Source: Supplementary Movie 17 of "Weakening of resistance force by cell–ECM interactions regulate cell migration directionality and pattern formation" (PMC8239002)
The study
The authors culture normal human bronchial epithelial (NHBE) cells on or in extracellular matrix gels and test how cells and the surrounding matrix affect each other during migration and pattern formation.

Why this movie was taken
It looks at NHBE cells and the gel around them in 3D culture. In the paper's 3D method, a dense clot of NHBE cells is placed in the centre of Matrigel in which human umbilical vein endothelial cells (HUVECs) are dispersed; that this sample also contains HUVECs is likely but not stated. Dye-quenched (DQ) collagen IV was added to the gel; its fluorescence reports degraded collagen. The movie has a time-lapse part, opening with a single greyscale transmitted-light view (apparently phase contrast), and a z-stack part, ending with a green fluorescence display of three section views and a 3D view of the cut planes. Green is presumably DQ collagen; no label confirms this. Time interval and scale are not given.

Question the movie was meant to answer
How do the NHBE cells and the gel around them change over time, and where is the DQ collagen signal in the volume?

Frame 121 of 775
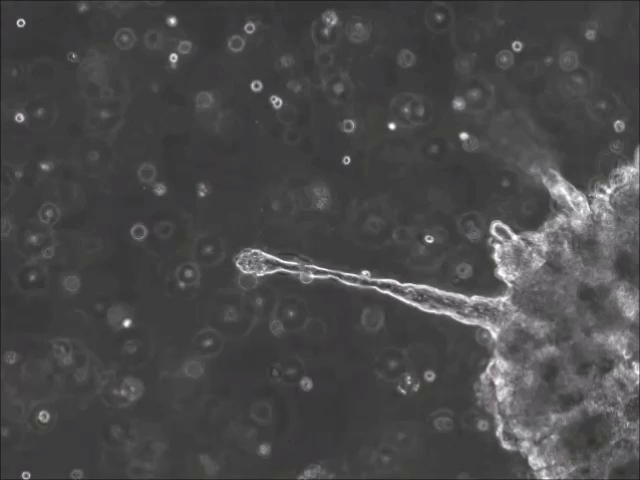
The NHBE cells are leaving a dense clot and entering the surrounding gel as cohesive, branch-like outgrowths rather than as scattered single cells. The longest strand is continuous with the clot, broad and granular at its base, narrow along the shaft and swollen at the tip. Its width suggests many cells joined end to end and side by side, although single cell borders cannot be resolved. A shorter lobe with a rounded finger and a partly out-of-focus spike show that the clot is sprouting at several sites and depths.

The gel around it, probably Matrigel, is rich in laminin and collagen IV. In other epithelia, tip cells pull on such matrix and may cut it with proteases, while followers stay coupled through cadherin junctions. The round, separate bodies throughout the gel are probably the dispersed HUVECs, some perhaps dead or debris; none visibly forms a network here.

The experiment asks how strands and gel change together, and where collagen IV is degraded, since cleavage relieves the quenching of DQ collagen. This transmitted-light view cannot report degradation. The strand is already well extended, but one frame cannot say whether its tip is advancing, paused or retracting.

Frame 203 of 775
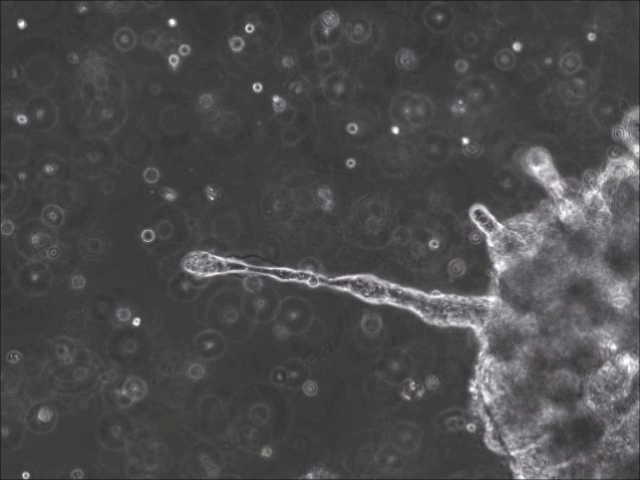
The long NHBE strand is advancing steadily and pulling on the gel as it goes, which settles the earlier question about its tip. As the swollen tip moves outward, the round bodies ahead of and beside it shift back toward the clot and slightly toward the strand axis, while distant ones barely move. Such a local pattern argues against stage drift and fits tip cells gripping matrix, probably through integrins, and hauling it rearward by actomyosin contraction. Local softening by proteolysis could contribute, but is not visible here.

Behind the tip, a thin neck persists while the shaft nearer the clot thickens into a bulge. Follower cells are probably feeding in from the clot, with the neck stretched between the pulling tip and this supply; division could also add bulk.

The short finger first wavers, then lengthens, and the clot margin creeps outward. The out-of-focus spike becomes a shorter, round-ended bud, having retracted or changed depth.

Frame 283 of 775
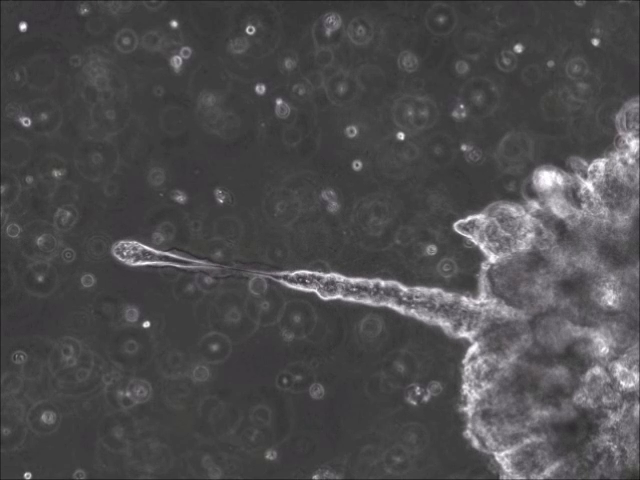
The long NHBE strand is separating into a fast leader and a slower follower column. The leader, one cell or a small group since borders are not resolved, keeps advancing at the swollen tip, slowing briefly and then speeding up, while the front of the broad granular shaft almost stalls late in the interval. The neck between them thins to faint threads, so the followers thicken the shaft but do not fill this gap. The threads may be stretched cell processes, or the tip may have detached and be leaving a track; this view cannot distinguish them.

A dark, wavy line that earlier edged only a short stretch of the neck lengthens and now runs along both sides, set well apart from the thinning threads and nearly as widely as the tip that passed there. The lines therefore probably mark the wall of a channel the tip opened by pulling or proteolysis, although strained or folded matrix remains possible.

The tip is still hauling gel inward: round bodies ahead of and beside it shift clotward about two to four times farther than remote ones.

Meanwhile, the short finger rounds up and merges into its swelling lobe, which ends in a broad-based point, probably as cells crowd in behind it. The neighbouring bud draws in or tilts out of focus, suggesting that not every sprout sustains its advance.

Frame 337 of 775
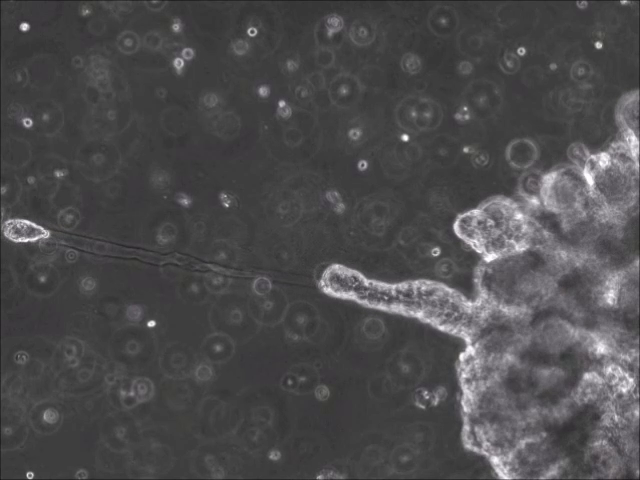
The leader breaks free of its follower column, and the gel recoils as it does, which shows that the link was under tension. Drawn-out threads join the two until about two-fifths of the way through the interval, then part within a single recorded image. At that moment bodies ahead of the leader, which had been creeping clotward, spring back outward by roughly a third of that shift, while bodies beside the column jump clotward. The threads were therefore probably stretched cell processes, carrying force between a leader gripping the gel and a contracting column.

The leader pulls its long tail into a compact teardrop less than half its previous length, then moves outward about two and a half times faster, while gel ahead of it hardly shifts. Tension from the followers had probably been restraining it, though tail recoil may have added an early boost. Its forward drive is its own, without a push from the clot.

The follower column shortens toward the clot, and its front rounds and thickens. Because this continues gradually after the break, contractility and tissue rounding probably add to any elastic recoil.

The paired dark lines lengthen behind the leader and remain after it leaves, which favours channel walls over simple strain folds. The channel already narrows slightly, so its walls are relaxing as well as remodelled. Followers do not enter it here. Bodies near the column still shift clotward, and the neighbouring lobe loses its point and becomes blunt.

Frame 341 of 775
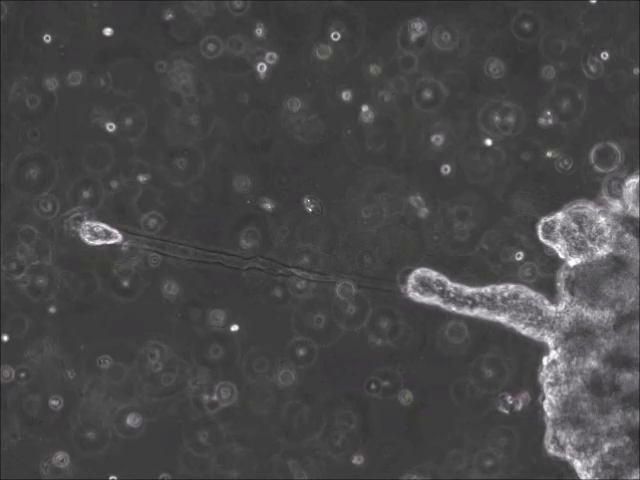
The freed leader keeps moving outward on its own while the follower column and lobe barely change. The view has been re-centred: column, clot and distant round bodies all shift together, so this is not gel flow or clot retreat. Measured against nearby bodies, the leader has advanced by about a sixth of its own length, no more than its usual step between recorded images, so little time was probably lost at the re-centring. It keeps a pointed rear, as expected of a cell that still has front–rear polarity and draws in its tail as it goes.

The channel still runs from the leader's rear almost back to the column. It does not visibly close over this short step, which is too brief to show whether the opening is permanent. Transmitted light still cannot separate compaction from collagen IV cleavage. The column's rounded front remains at the channel mouth, so its earlier shortening has paused, at least briefly.

Blurred material just ahead of the leader could be an out-of-focus protrusion or an encountered body; that area was previously outside the view.

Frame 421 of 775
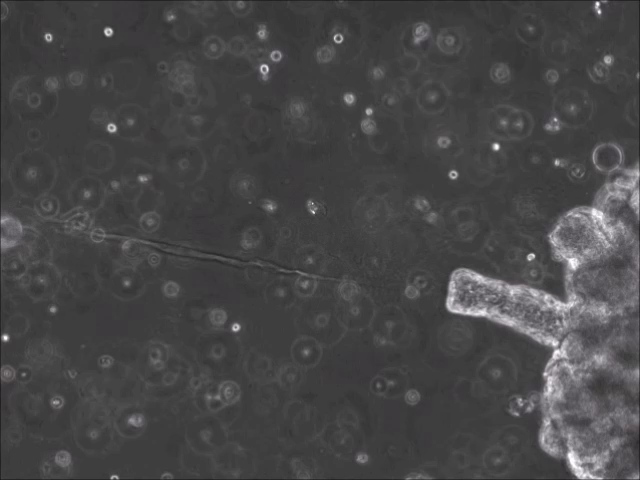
The NHBE cells now split into two behaviours: the freed leader keeps travelling but slows, while the follower tissue contracts and rounds. The leader's burst is short-lived. Its outward speed falls early in the interval, while it is still compact and largely in focus, to about a third of its peak, close to its rate before the break. It then moves on steadily nearly to the view's edge and blurs into a rounded patch, so it is probably changing depth, and that may account for part of the slowing. The blurred material once ahead of it stays put as it passes, so it was not a protrusion.

The follower column resumes shortening, fastest early, then more slowly, and its bulge and waist merge into a thicker, blunt cylinder. The lobe rounds into a dome. Actomyosin tension and cell–cell cohesion probably drive both. Round bodies near the clot shift toward it while distant ones stay put, so the clot side is still drawing in gel.

The channel narrows along its whole visible length, not only near the column. Its outer part loses about 40% of its width while its dark edges stay as sharp as before, so focus does not explain the change; the stretch beside the retreating column fades from view. The gel is probably recovering slowly, as a viscoelastic matrix would, leaving a narrower residual track.

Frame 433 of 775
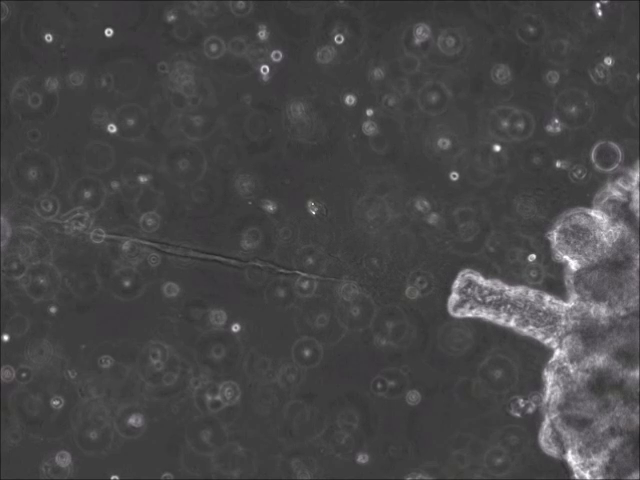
The follower column has nearly stopped shortening and is reshaping its front instead. Its leading face, flat and blunt before, gradually dips in the middle as the two corners swell into rounded shoulders, leaving a slightly flared end, while the column's length hardly changes. Contraction and resistance from the gel may now be nearly balanced, with front cells rearranging locally. The shoulders could be competing new leaders, an early step toward splitting or renewed invasion, but neither has extended a protrusion into the gel, so uneven contraction or surface rounding could also explain them.

The freed leader keeps moving outward and has almost left the view, with only a blurred edge remaining, so it has not stalled. The outer channel persists behind it at about half its early width without visible further closure over this short interval, which fits a residual, remodelled track but is too brief to show that recovery has ended. Round bodies near the column barely shift, suggesting that the clot side's net pull on the gel has also eased for now.

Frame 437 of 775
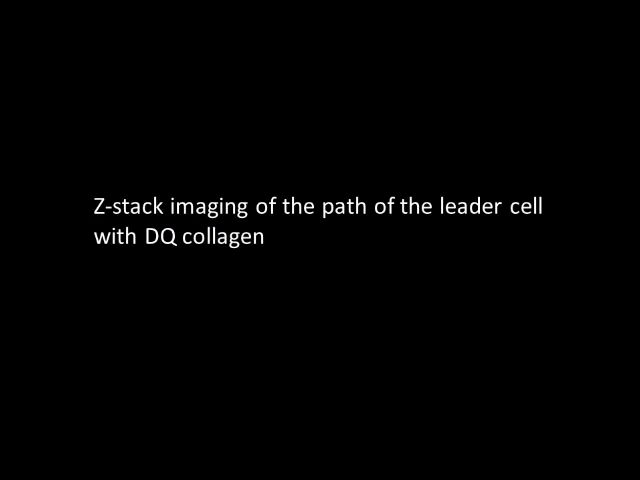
No new cell behaviour can be read here: the time-lapse ends and a title card introduces z-stack imaging of "the path of the leader cell with DQ collagen". The last live view left the follower column blunt and nearly still, the detached leader almost out of view, and the outer channel narrowed but persisting in the gel.

The authors' wording treats that channel as the leader's path and the leader as one cell; its borders were never resolved, so this view cannot confirm the count.

The z-stack can now test how the path formed. If the leader cut collagen IV as it moved, unquenched DQ signal should line the track, perhaps as a tube wall around a darker lumen. If it mainly pushed or pulled matrix aside, signal should be weak, although compaction could concentrate residual fluorescence and taken-up fragments could light up cells. A single stack would show where cleaved collagen lies, not when it was cut.

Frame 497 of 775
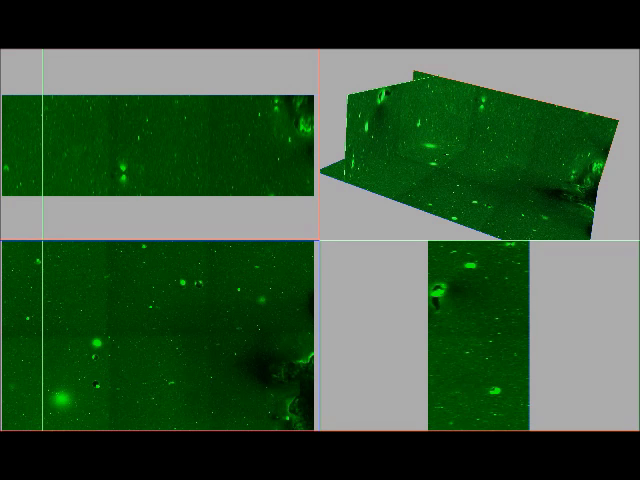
The gel carries two kinds of DQ collagen IV signal (assuming this display is DQ): a dim, even background and intense local deposits at cells. This is a fixed volume, so it shows where degradation has accumulated, not when it occurred. At one end, a large dark mass with bright, ragged edges is probably the NHBE follower tissue or clot margin, with cleaved collagen at its interface with the gel.

Far from that mass, the cross-section cuts a bright, partly hollow body beside a dark cavity with a faintly bright rim. This may be the leader or its path, which would fit proteolysis accompanying displacement of matrix, but one section cannot establish a continuous tunnel. Smaller bright bodies scattered elsewhere are probably HUVECs or debris, so degradation may not be unique to NHBE cells; internalised fragments could also contribute. Dim gel beside the mass and behind the hollow body may be optical shadowing rather than collagen loss.

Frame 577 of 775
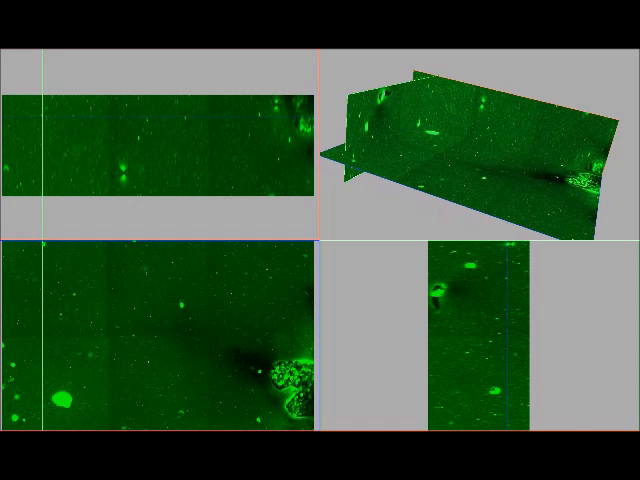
The NHBE tissue carries strong DQ signal inside as well as at its edge. As the section moves through the fixed volume into the tissue (a change of depth, not time), many bright granules appear, separated by dark spaces. They are probably cleaved collagen IV taken into endolysosomes, or trapped between cells; cell borders are not resolved well enough to choose. In breast cancer cultures, DQ collagen IV fragments occur both inside and around cells [PMC4643019]. This corrects my earlier "dark mass", which was a section grazing its margin. One blunt lobe plausibly matches the follower column. The other lies on the flank opposite the time-lapse's neighbouring lobe, if orientation is kept, so it may be the clot margin instead. Their bright outline suggests degradation or compaction where cells meet gel.

The gel beyond stays dim, so intense signal is local to cells. A diffuse dark band runs outward from the column but has no bright wall in this plane, so it may be shadow from the path at another depth rather than the channel itself. It is darkest right at the column front, where gel locally poor in DQ substrate is another possibility. One isolated body sharpens into a solid bright patch, probably a HUVEC or debris, so strong signal is not confined to the NHBE mass.

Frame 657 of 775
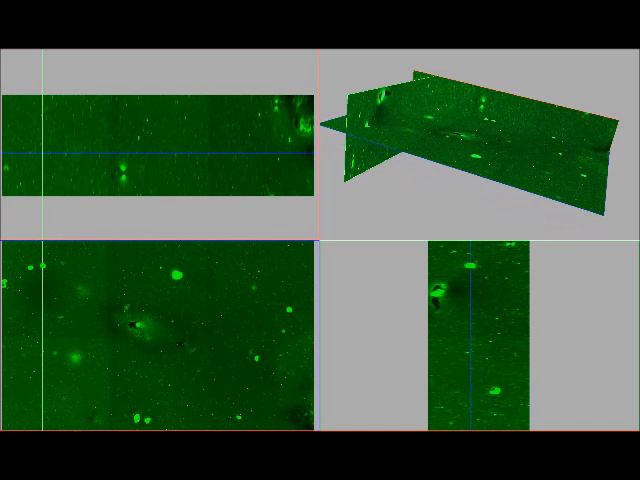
The leader's path now appears as a sloping, partly hollow track through the gel, with a local haze of DQ collagen IV signal around dark openings. These are successive depths of a fixed volume, not stages of invasion. As the section leaves the NHBE tissue, a faint patch appears and shifts steadily away from the tissue, sharpening into a dark core with a bright spot beside it. For several planes a thin bright seam runs from the patch back toward the column, and a smaller dark opening later appears on that side. The seam is probably the tissue-side stretch of the path, narrowed almost shut, as the channel had faded there in the time-lapse. The patch lines up between the follower column and the distant hollow body, so all three probably belong to one path, strengthening the tunnel reading. The dark band fades as the patch emerges, consistent with shadowing.

The haze reaches about 1.7 times the background, weaker than the brighter parts of the NHBE mass. The leader probably cleaved some collagen IV while displacing matrix, although compaction could also raise residual fluorescence: in plastic gels, migrating cells leave lasting channels with densified edges without needing proteases [PMC6175826]. No continuous bright wall is visible. Solid bright bodies off the path, probably HUVECs or debris, still show that strong signal is not unique to it.

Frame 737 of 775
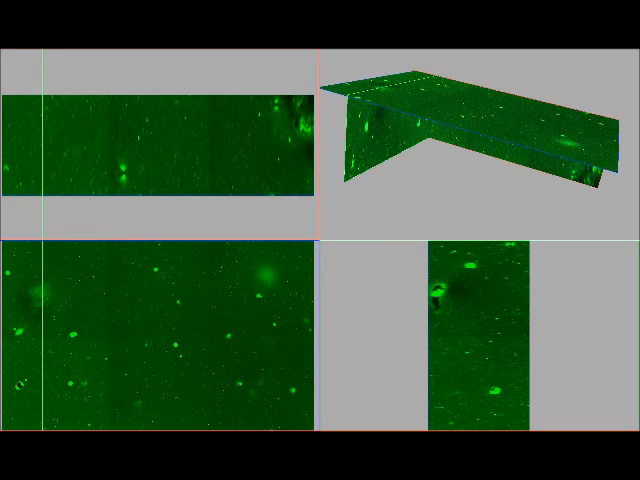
The leader's path now reads as a nearly continuous sloping tunnel with a strongly DQ-positive body at its far end, probably the leader itself. As the section moves on through the fixed volume, the hazy patch dims and gives way to a narrow dark slit farther from the NHBE tissue. The slit shifts outward again, then meets a bright, partly hollow body whose curved dark cavity opens back toward the tissue. By the last plane only a blur remains there, so the body sits near the edge of the stack. This slope supports the earlier guess that the leader blurred in the time-lapse because it changed depth.

The slit's rim is only faintly bright, whereas the body is intense. Cleaved collagen IV may therefore be concentrated at or inside the leader, perhaps by endocytosis, with little retained along the wall; fragments could also have diffused away. Displacement of matrix probably helped open the tunnel. Bright bodies elsewhere, some partly hollow, show that neither strong signal nor local cavities are unique to the leader.

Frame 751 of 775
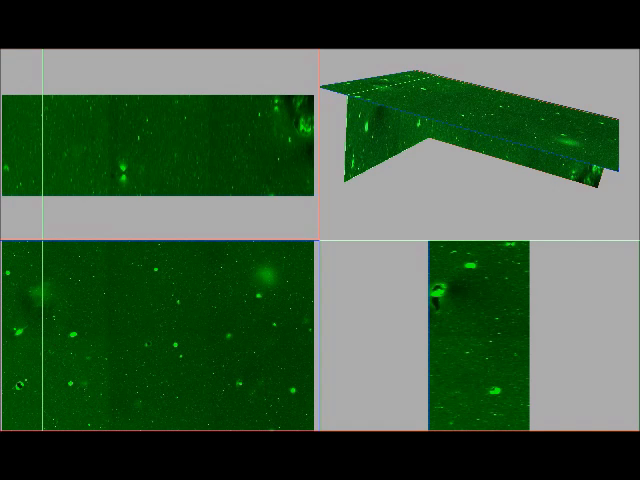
The biology does not change here: the section makes only a last small step to the edge of the same fixed volume, and the distribution of DQ signal stays as it was. In the crosswise cut, the strongly DQ-positive, partly hollow body that is probably the leader still lies against that edge, and the final plane shows only its blur. The stack may therefore cut off part of the body or its path, so my "far end" of the tunnel is only the end of what was imaged.

A second hazy patch, closer to the NHBE end but without a visible track, persists in this plane. It is probably out-of-focus light from another DQ-positive body, so haze alone does not mark a leader's path. Overall, strong signal remains local to cells against dim gel. That fits pericellular collagen IV degradation, perhaps with uptake of fragments, but without a protease-inhibited control it does not show that cleavage was needed to open the tunnel.

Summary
NHBE cells invade the gel as a cohesive strand led by a motile tip that pulls matrix toward itself, while the tissue behind supplies followers and holds the tip back. Times are frame numbers, because no interval is given. From 121 to 283 the tip advanced, nearby round bodies shifted clotward, and the neck thinned to threads as the follower column thickened. The link broke between 303 and 305, and the gel recoiled at once: outward ahead of the leader, clotward beside the column. The leader, one cell or a small group, became teardrop-shaped and moved about two and a half times faster until about 337, leaving a channel. It then slowed to near its earlier rate by about 365 and had nearly left the view by 433. The followers shortened into a blunt column and then almost stopped, its front dipping between two shoulders. The channel narrowed to about half its width and faded beside the column.

The z-stack (497–751) steps through depth, not time. Presumed DQ collagen IV signal is strong in and around NHBE tissue and in the probable leader, weaker along the sloping path, and dim in open gel.

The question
The movie answers it partly. The changes in cells and gel are clear: the strand extends and pulls gel inward (121–283), the tensed link breaks and the leader leaves a channel (303–337), and the followers retract while the channel narrows (337–433). Where the signal lies is also fairly clear, if the display is DQ: granular within the tissue (577), hazy around the path, at up to about 1.7 times background (657), and intense in a partly hollow body at its outer end (before 737), with other bright bodies off the path. How the channel formed remains open. One stack cannot date degradation, compaction could raise the signal, and there is no protease-inhibited control. That the bright body is the leader is inferred from alignment alone.

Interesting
First, the leader sped up once its link broke, and the gel's two-sided recoil shows that the link carried tension, so followers may act as a brake as well as a supply. The burst did not last, so stored tension and tail retraction may explain part of it, and a change of depth part of the slowing. I am confident of the speed changes and the recoil, moderately of the cause. Laser-cutting the neck, or inhibiting myosin locally in the followers, would test it.

Second, the channel narrowed along its whole visible length with its edges still sharp, yet a thin track remained, and no followers entered it during the time-lapse. In the z-stack the path is a narrow dark slit, with a thin seam on the tissue side. Slow viscoelastic recovery over some permanent remodelling would fit; in other plastic gels cells open lasting channels without proteases [PMC6175826]. I am confident of the narrowing, moderately of the cause. Repeated z-stacks with embedded beads, with and without protease inhibitors and with relaxation of the cells at the end, would separate recoil from lasting change.

Third, DQ signal is granular inside the tissue and far stronger in the probable leader than along the slit's wall, suggesting uptake of collagen IV fragments rather than retention in the wall. The brighter haze midway along the path shows that the wall is not uniform. My confidence is low to moderate. Lysosome and membrane markers, endocytosis inhibitors, and live DQ imaging of a labelled leader would test it.

